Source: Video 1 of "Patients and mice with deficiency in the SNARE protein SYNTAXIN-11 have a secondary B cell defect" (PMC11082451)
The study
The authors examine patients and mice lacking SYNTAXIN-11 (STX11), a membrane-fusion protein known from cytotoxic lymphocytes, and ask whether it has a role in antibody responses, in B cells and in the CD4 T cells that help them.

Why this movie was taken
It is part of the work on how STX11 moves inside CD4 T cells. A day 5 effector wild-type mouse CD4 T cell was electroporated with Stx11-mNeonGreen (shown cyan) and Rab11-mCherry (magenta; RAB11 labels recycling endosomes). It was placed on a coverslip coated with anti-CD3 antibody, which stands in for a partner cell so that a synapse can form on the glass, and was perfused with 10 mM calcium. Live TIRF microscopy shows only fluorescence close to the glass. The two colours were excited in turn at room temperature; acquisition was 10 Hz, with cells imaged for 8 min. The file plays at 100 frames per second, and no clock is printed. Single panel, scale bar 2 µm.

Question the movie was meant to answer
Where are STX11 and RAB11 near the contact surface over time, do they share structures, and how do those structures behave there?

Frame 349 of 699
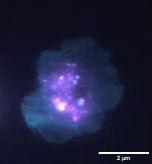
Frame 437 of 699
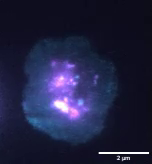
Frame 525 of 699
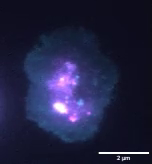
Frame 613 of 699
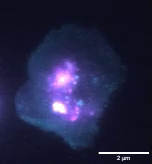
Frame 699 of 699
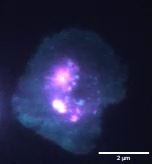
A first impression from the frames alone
STX11 stays as compact, immobile patches for hundreds of frames after RAB11 is lost. Frames 340-699 show both spots fixed in place with little RAB11; the lower one becomes irregular or lobed from about 499 but does not disperse. A lipid-anchored protein that has joined the plasma membrane would be expected to diffuse away within seconds unless held. Inference: the SNARE is trapped in a cluster or scaffold, fusion is incomplete and the compartment stays intact, or these are docked vesicles that lost only RAB11. The lobed late shape suggests several sub-bodies. This retention is the main tension with a simple full-fusion reading.

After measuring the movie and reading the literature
Fusion protein stays put after vesicle marker vanishes
At one spot in one T cell, the fusion protein STX11 stays in a small fixed patch for at least 376 movie frames after the vesicle marker RAB11 has mostly disappeared there; the paper already reports and interprets the first half second of this event.

First, the limits: no test of fusion or trapping can be run here. The file has no surface-access label, cargo signal or bleaching step, and shows one RAB11 cell. Cause and mechanism are untested.

STX11 is a SNARE without a transmembrane segment, so once its carrier merges with the surface one might expect it to spread. At one of three candidate sites it clearly did not. At the lower patch the main body's RAB11 falls to about 31% within two frames, 321-323, and below 10% by 401-439. Its STX11 brightens for one frame, returns to the level of frames 317-319, and still holds about 70% of that at the end. From 381 to 699 it shifts less than half a pixel and does not widen. No codec keyframe coincides, and the paper's own line profile shows the step independently.

The other two sites are weaker. At the upper-right spot RAB11 halves, drifts down and partly rebounds in a crowded area. A tubule on the right loses most of its STX11 too and leaves a drifting remnant, and its timing coincides with a keyframe.

The shape claim needs correcting. The lower compartment was double from the beginning. The small body kept RAB11 until 369-371, then both labels dropped together. The rest became rounder; the slight late irregularity goes with neighbouring puncta.

My preferred reading is fusion with STX11 confined in a cluster (about 60%). The STX11-only flash favours it, but is a single frame. Against it, some RAB11 lingers, no spreading ring is seen with a test of marginal power, and the spot was already slow before the loss. A docked vesicle that shed RAB11 (about 25%) remains open, because the paper scores fusion only as a sudden drop in fluorescence. A tag next to the acylated tail is a further caution.

The paper already reports this very event: RAB11 lost, STX11 sustained, read as a hotspot. Reviews describe STX11 clusters delivered by recycling endosomes as docking spots in CD8 T cells. The perceived tension is thus largely the authors' own point. What the movie adds, for one site, is duration: at least 376 frames, roughly 38 s at 10 Hz or about 4 min if the file spans 8 min. It also adds lack of movement, slow partial loss and a neighbour with the opposite fate.

Video 2, with RAB7, gives no comparable site, but the detector also returns six reverse calls in Video 1 and misses two of the three sites, so this says little. Sound for one patch in one cell, mostly explained, low interest.

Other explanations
1. Docked endosome sheds RAB11 without fusing, about 25%. For: STX11 level, position and width barely change, residual RAB11 fades later. Against: most RAB11 leaves within 2 frames, and STX11 flashes first. Not excluded.

2. Incomplete or kiss-and-run fusion with the vesicle body kept, about 12%. For: persistent exocytic events with clustered cargo exist for neuronal receptors (PMC4217495). Against: nothing here reads pore state.

3. STX11 held at ER-plasma membrane junctions via Orai1, under 2%. STX11 binds Orai1 but did not join Orai1:STIM1 puncta (PMC13679927).

4. Pure display or codec artefact: under 2% for the lower patch (Fig. 7L is independent); perhaps 20-30% for the upper-right spot being mis-measured in a crowded area.

Modifier, not exclusive: overexpression or tag effect. The primer/vector text implies a C-terminal mNeonGreen (inference) beside the cysteine-rich region whose S-acylation anchors STX11 in NK cells (PMC4049605); it could change mobility under any reading.

The finding's 'several sub-bodies' reading: partly right, but the second body was present before the RAB11 loss and left at 371.

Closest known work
Nearest: PMC11082451 (opened, relevant passages and Fig. 7): same cell, same lower event, same hotspot reading. Left as new: persistence of at least 376 frames instead of 0.5 s, lack of movement, slow partial loss, and a neighbour with the opposite fate.
PMC5241346 (review, passages read): reports Halimani et al., STX11 brought by recycling endosomes and clusters acting as docking spots in CTL; no post-fusion lifetime in passages read. The Halimani primary paper was not found in the collection and not read.
PMC10233144 (review, passages read): STX11 patches as hotspots for lytic granule release.
PMC4217495 (passages read): persistent exocytic events in neurons; receptors, not a SNARE.
PMC4791091 (passages read): endogenous STX11 at the CTL plasma membrane; contrasts with tagged overexpressed protein.
PMC4049605 (passages read): S-acylation anchors STX11 in NK cells.
PMC4571095 (passages read): SNAP23/VAMP2 and RAB11 in recycling-vesicle exocytosis by TIRF; no retained syntaxin in passages read.
PMC13679927 (passages read): STX11-Orai1 binding, no co-clustering in STIM1 puncta.

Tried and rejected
- Late lobing as a change of the patch itself: not favoured; aspect ratio falls after 371, neighbours account for the outline, though misfit rises late.
- Synchronous lasting loss at two upper spots at 313: the upper-left regains RAB11 within about 15 frames.
- Outward cloud of RAB11 or STX11 as proof of fusion: not seen, test of marginal power.
- Counting retained sites automatically: 3 RAB11-lost/STX11-kept calls in Video 1 (two at the lower compartment, with STX11 47 and 52 after 100 frames; one moving structure, 11), but 6 reverse calls, one of which also kept its label at 33 after 100 frames in the crowded cluster. It missed the upper-right and third sites. Video 2: 0 and 0. Not specific or sensitive enough for a frequency.
- 'Conserved STX11 integral' from a one-body fit: replaced, because the second body inflated it.
- A diffusion coefficient: dropped, since frame interval and scale are uncertain.

